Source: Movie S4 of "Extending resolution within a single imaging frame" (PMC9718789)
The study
The authors describe an image-processing algorithm meant to sharpen fluorescence images, and try it on test samples and on several live and fixed biological samples.

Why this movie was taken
It is one of the live-cell examples. It shows the head of a live mouse sperm from a CD1 male, incubated in capacitating medium, immobilised on a concanavalin-A-coated coverslip and filmed to study acrosomal exocytosis, in which the acrosome, a vesicle in the sperm head, fuses with the plasma membrane. The methods name no drug to trigger it. Magenta is FM4-64, a dye in the medium that fluoresces when bound to membranes; green is SiR-actin, which labels F-actin; white is where both are bright. Each time point is a single-frame MSSR image (sf-MSSR, order 0), not an average of many. One panel; time points 30 s apart; printed clock from 00:30 to 19:00 min; scale bar 1 µm.

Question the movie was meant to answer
Do the membrane dye signal and F-actin in the sperm head change over this period, and if so where and when?

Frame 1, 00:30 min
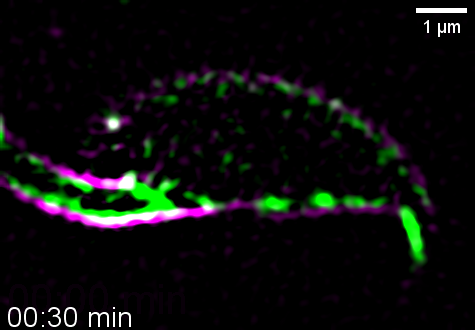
This is the flattened, hook-shaped head of a mouse sperm, joined at the neck to the flagellum and ending in a curved apical hook. The nucleus fills most of the head, and the acrosome, a single large secretory vesicle, caps it along the convex dorsal edge toward the hook. In capacitated mouse sperm, the outer acrosomal membrane can fuse with the overlying plasma membrane at many points, sometimes spontaneously, releasing the vesicle's contents and exposing membrane that helps the sperm reach the egg. FM4-64 in the medium can bind this newly exposed membrane, so exocytosis should brighten the acrosomal region. Other work suggests that F-actin builds up during capacitation and must be at least partly dismantled before fusion; SiR-actin lets the two be compared.

At this point the acrosome is probably intact: FM4-64 outlines the dorsal and ventral edges only faintly, while membrane at the neck and start of the flagellum binds it strongly. F-actin is concentrated in a branched structure at the neck, in patches just inside the ventral membrane and in a short rod at the hook, with weaker fragments along the dorsal edge. The faint internal speckles could be noise sharpened by single-frame processing, so I would not read them as actin structures or fusion sites.

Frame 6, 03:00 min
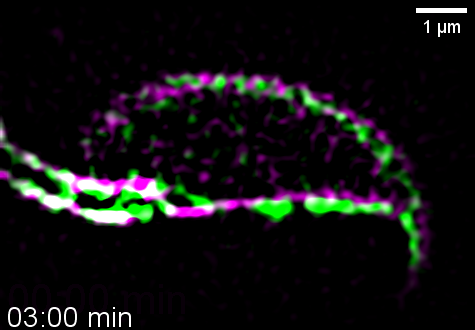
The sperm head is taking up more FM4-64 and its dorsal F-actin signal is rising, but nothing yet shows that the acrosome has fused. FM4-64 along the dorsal edge climbs up to 02:00 and at 03:00 is still a thin line, roughly two and a half times its starting strength. The dip after 02:00 is absent from the paper's 100-frame averages of this cell (Movie S6), so it is noise rather than membrane loss. Slow dye loading, better focus or early patchy fusion could each strengthen a thin outline. Dorsal F-actin about doubles over the same time; this fits the actin polymerisation of capacitation (PMC10707520) or better focus, and shows no clearing of the cortex before fusion.

Between 01:00 and 01:30 the ventral FM4-64 line jumps inward by about 0.2 µm while the F-actin patches hardly move, so patches that lay on its inner side now lie on its outer side. By 02:00 the solid F-actin wedge at the neck has given way to two F-actin-rich walls overlapping FM4-64, and the hook rod thins. Because all of this comes nearly together, a tilt or focus change is likelier than actin remodelling.

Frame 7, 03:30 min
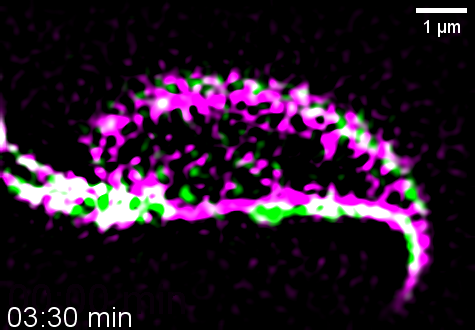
The sperm head abruptly takes up much more FM4-64, making this the first strong candidate for the start of acrosomal exocytosis. Within 30 s the dye over the acrosome roughly triples, and the thin outline becomes a patchy band about 0.7 µm deep just inside the dorsal edge. Multiple fusion openings would probably let dye reach the inner membranes of the vesicle this way, faster than slow loading would. An oblique FM4-64 strand also lights up in the mid-head above the ventral F-actin patch, where there was almost none at 03:00; it may mark a membrane boundary such as the acrosome's rear margin, but that is a guess. The ventral membrane, hook and neck brighten too, so membrane change elsewhere or sudden permeability remains possible. The hook shifts by about 0.13 µm and the two F-actin walls at the neck merge into a blurred mass, so the head moves or tilts slightly, but far less than the depth of the new dye band.

F-actin does not disappear: it remains on the ventral side and in the hook, now largely overlapped by FM4-64, and its total along the dorsal edge rises. In 100-frame averages of this cell (Movie S6) it becomes more diffuse along the rear half of that edge, which would fit local loosening of the cortex but could also be defocus.

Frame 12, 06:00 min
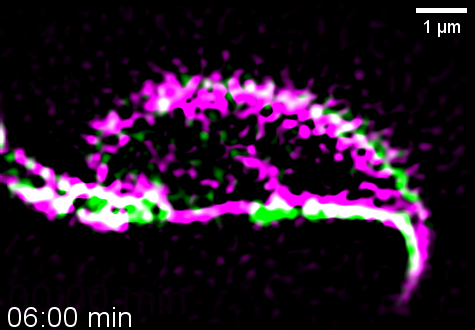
The sperm head keeps its raised FM4-64 signal and then takes a second, smaller step up by 06:00, which strengthens the case that exocytosis began at 03:30. Single frames from 04:00 to 05:30 show a thinner, dimmer dorsal band and hook, but in 100-frame averages of this cell (Movie S6) the acrosomal signal stays within about 5% of its 03:30 level, so the dip is noise. Between 05:30 and 06:00 the band fills in and brightens along the acrosome, as if more inner membrane were becoming accessible in stages. Membrane exposed by fusion should hold dye like this; a sudden loss of membrane integrity could too, although the head behind the acrosome stays almost unlabelled.

F-actin stays along the dorsal edge, strongly toward the hook, and in the averages it increases by about 40% from 03:30 to 06:00. There is therefore no lasting disassembly of the cortex at the time of dye entry. By 06:00 dorsal F-actin toward the hook lies between the main FM4-64 band and a faint outer dye line, probably remaining plasma membrane. The ventral F-actin patches persist, and the blurred F-actin at the neck begins to separate into two walls again.

The oblique FM4-64 strand brightens with the acrosomal band and is most continuous at 06:00, which ties it to the same membrane event.

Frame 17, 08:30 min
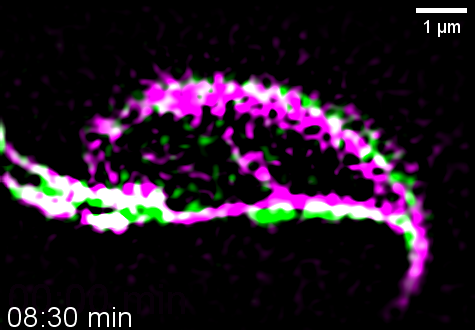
The sperm head has reached a plateau: the acrosomal region holds its raised FM4-64 signal, and no new burst of uptake marks a further fusion event. The dorsal band stays broad and patchy; its slight narrowing at 07:30 is single-frame noise, since averages of the same cell (Movie S6) are level. An abrupt onset followed by minutes of retention fits dye bound to acrosomal membranes opened by exocytosis better than gradual loading. A sudden loss of membrane integrity would also persist, and no viability marker excludes it.

F-actin along the dorsal edge is at its strongest, mostly on the outer side of the main FM4-64 band; toward the hook a faint second dye line lies about 0.3 µm outside the actin. The cortex thus appears sandwiched between remaining plasma membrane and a deeper membrane, probably the inner acrosomal membrane. The ventral F-actin also lies outside the dye; because these offsets point in opposite directions, a simple shift between channels cannot explain both. The gap between the ventral F-actin patches closes and reopens in single frames but stays closed in the averages, so it is not remodelling.

The oblique FM4-64 strand stays anchored to the ventral edge throughout, making it a stable membrane feature rather than noise, though its identity remains uncertain.

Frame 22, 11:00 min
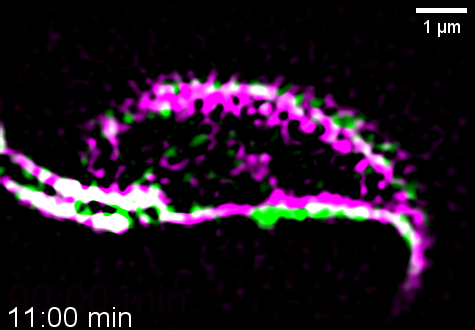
The sperm head stays on its plateau: FM4-64 remains in a broad dorsal band over the acrosome, with no new burst of uptake. The band thins slightly toward the hook by 11:00, but no more than in other single frames, so this is not membrane loss. Dye retained on membranes already opened still fits; a very slow fall seen in averages of the same cell (Movie S6) could be bleaching.

F-actin persists on the outer side of this band and in the ventral patches, so dye entry has not required wholesale clearing of cortical actin. It is, however, beginning to weaken along the dorsal edge and in the hook, by roughly a fifth, while F-actin at the neck changes little. That points to gradual local disassembly after dye entry rather than before it, though the change is still small. The ventral F-actin begins where the oblique FM4-64 strand meets the edge and the ventral dye layer thickens toward the hook. That shared position suggests a real boundary, possibly the acrosome's rear margin.

The strand looks fragmented and faint at 11:00, but in the averages it is still bright and continuous, so its break is noise. The two walls at the neck also remain separate there, giving no sign of remodelling.

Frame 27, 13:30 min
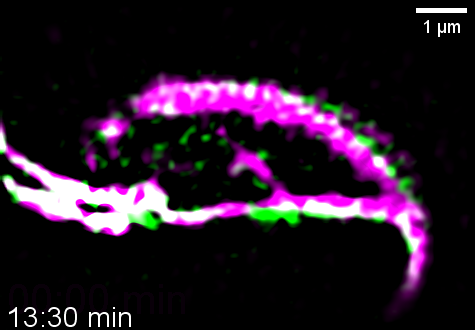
The sperm head holds its plateau, and no new step of acrosomal exocytosis is visible. At 13:30 the patchy FM4-64 band looks like a dense, continuous crescent over the acrosome and the strand, ventral edge, hook and neck look smoother, but the dye speckle outside the cell vanishes in the same frame while F-actin keeps its usual grain. Averages of the same cell (Movie S6) do not rise at 13:30, so this is a less noisy FM4-64 image, not dye entering newly opened membrane. It is useful because it shows cleanly what the earlier noisy frames only suggested: a filled layer of labelled membrane along the whole acrosome, with little dye in the head behind it.

F-actin still borders the outer dorsal edge and persists ventrally, but in the averages the dorsal and hook signals continue to weaken slowly. The ventral F-actin strip now tends to split into two patches, clearest at 12:00 and partly visible in the averages too, so some local loss there is probable.

The oblique FM4-64 strand is continuous with the ventral edge and separates the labelled acrosomal side from the dark rear of the head, as a boundary at the acrosome's rear margin would.

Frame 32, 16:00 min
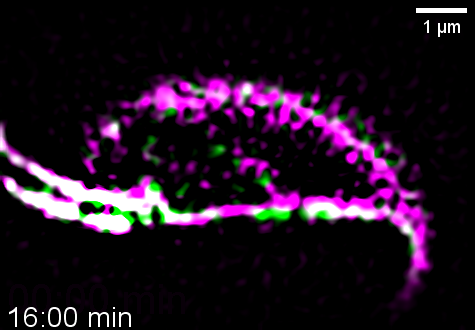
The sperm head keeps its acrosomal FM4-64 label but is losing F-actin from the same region. By 14:00 the dye again appears as a broad, broken band and is patchier at 16:00; because averages of the same cell (Movie S6) stay level from 13:30 to 16:00, the patchiness is noise and the labelled membrane is retained. No new fusion step is visible.

Dorsal F-actin becomes sparser through the interval and is weak at 16:00, about one third lower than at 13:30 in the averages, and the hook weakens too. F-actin at the neck, where the signal is partly saturated, hardly changes. Bleaching alone should dim both, so gradual disassembly of the cortical actin over the reacted acrosome is the more likely reading. It comes minutes after the dye entered, so it is not the clearing thought to precede fusion. F-actin persists in the two ventral patches, which stay separate from 14:00 to 16:00, consistent with slow local remodelling on that edge.

The oblique FM4-64 strand seems to break and reconnect, but in the averages it stays in place and only dims, consistent with a fixed membrane boundary.

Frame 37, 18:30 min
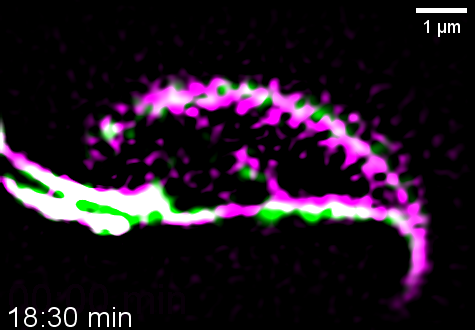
The sperm head shows no new step of acrosomal fusion, and its dorsal F-actin stays low. At 16:30 FM4-64 again looks like a dense dorsal crescent while the speckle outside the cell vanishes, then returns to a patchy band by 17:00; averages of the same cell (Movie S6) are flat, so this is a less noisy image and the labelled membrane has not changed.

At 18:30 F-actin looks prominent and smooth along the outer dorsal edge, in the ventral patches and at the neck, but only the SiR-actin image loses its grain and the averages show no rise. This is therefore not polymerisation. The weakened dorsal and hook F-actin persists through the interval, no longer falling much, as expected if disassembly over the acrosome has largely run its course. The ventral patches seem to rejoin at 16:30 and 18:30, but a gap remains between them in the averages, so the slow ventral change still stands.

The oblique FM4-64 strand is continuous at 16:30, 17:30 and 18:00. Small F-actin spots recur beside it, and in the averages they join into a thin line along it, so actin probably lines this membrane boundary.

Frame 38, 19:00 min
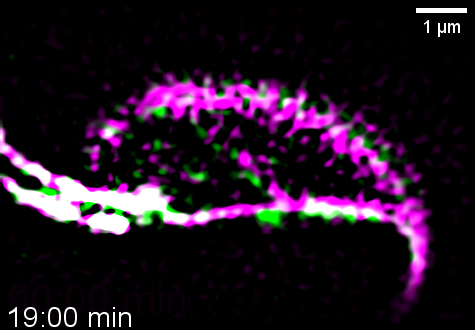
The sperm head ends the movie with its raised FM4-64 signal intact and no new fusion step. The dye still forms a broad, ragged band over the acrosome, many times stronger than the faint outline at 00:30. Most of this gain arrived in one step at 03:30, with a smaller one by 06:00, and it has been held for about 15 min with only a slow decline. Abrupt onset, depth and persistence make acrosomal exocytosis the best explanation; gradual loading is unlikely, but without a content-release or viability marker a sudden loss of membrane integrity is not excluded.

Dorsal F-actin is again small fragments, the ventral patches are separate and the gap between the neck walls is visible. Compared with 06:00-08:30, F-actin is lower by about half along the dorsal edge and in the hook and by about a third ventrally, while the neck is nearly unchanged. The cortical actin over the acrosome has therefore partly disassembled after dye entry, leaving the dorsal signal close to its level just before 03:30.

The oblique FM4-64 strand still meets the ventral edge, and a short F-actin segment runs along its neck-facing side. That modestly supports an actin-lined membrane boundary, possibly the acrosome's rear margin.

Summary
A mouse sperm head carries one large secretory vesicle, the acrosome, over its nucleus. After capacitation, the outer acrosomal membrane can fuse with the plasma membrane, exposing inner membranes that FM4-64 can bind. Other work suggests that cortical F-actin is dispersed before fusion (PMC10707520).

At 00:30 FM4-64 only faintly outlines this head, while F-actin lies at the neck, along the ventral edge, in the hook and in dorsal fragments. The outline strengthens modestly by 02:00. At 03:30 the dye over the acrosome roughly triples within 30 s, filling a band about 0.7 µm deep and lighting an oblique strand, the ventral edge, the hook and the neck. A smaller step follows by 06:00, and the signal then holds to 19:00 with only a slow decline. The paper's 100-frame averages of the same cell (Movie S6) show both steps and none of the later swings: the dip after 04:00 is noise, and the dense crescents at 13:30 and 16:30 are less noisy images. Dorsal F-actin rises around and after dye entry, peaks at about 06:00-08:30, then falls by about half. Acrosomal exocytosis starting at 03:30, the authors' own reading, is the best explanation.

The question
Yes, both signals change. FM4-64 rises lastingly over the acrosome, ventral edge and hook, abruptly at 03:30 and again by 06:00; compare 00:30 and 03:30 with 11:00, 16:00 and 19:00. F-actin does not clear from the dorsal edge before dye entry. It strengthens, lies on the outer side of the main dye band, and then weakens from about 09:00 to 16:00: about half is lost dorsally and in the hook and a third ventrally, while the partly saturated neck hardly changes, so bleaching alone is unlikely. The F-actin rise at 18:30 is a single smoother image. The neck and ventral changes between 01:00 and 02:00 probably include tilt or focus, and the hook shifts by about 0.13 µm at 03:30, too little to make the new band. The movie shows one cell without a content-release or viability marker or an untreated-dye control, so sudden loss of membrane integrity is not excluded.

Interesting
First, the oblique FM4-64 strand appears with the 03:30 step, brightens by 06:00 and meets the ventral edge where its F-actin begins; F-actin segments lie beside it at 16:00 and 19:00 and form a thin line in the averages. It may be the acrosome's rear margin. I am confident the strand is real, less sure of its identity; an acrosomal matrix or equatorial-segment marker, imaged in three dimensions, would test this.

Second, a spot at the rear dorsal corner carries both FM4-64 and F-actin in all five frames shown here, already bright at 00:30 when the acrosomal edge is faint. It could be an actin-anchored membrane fold. Its persistence is fairly certain, its nature a guess; correlative electron microscopy could resolve it.

Third, dorsal F-actin toward the hook lies between two FM4-64 layers from about 06:00, a faint outer line and the main inner band. This is what the authors describe for a fenestrated plasma membrane above actin and a newly stained inner acrosomal membrane. Ventral F-actin also ends up outside the dye, but that switch comes at 01:30, before the step, when the dye line jumps inward by about 0.2 µm; tilt could explain it. My confidence is moderate for the dorsal layers and low for the ventral switch; z-stacks with a separate plasma-membrane marker would distinguish them.

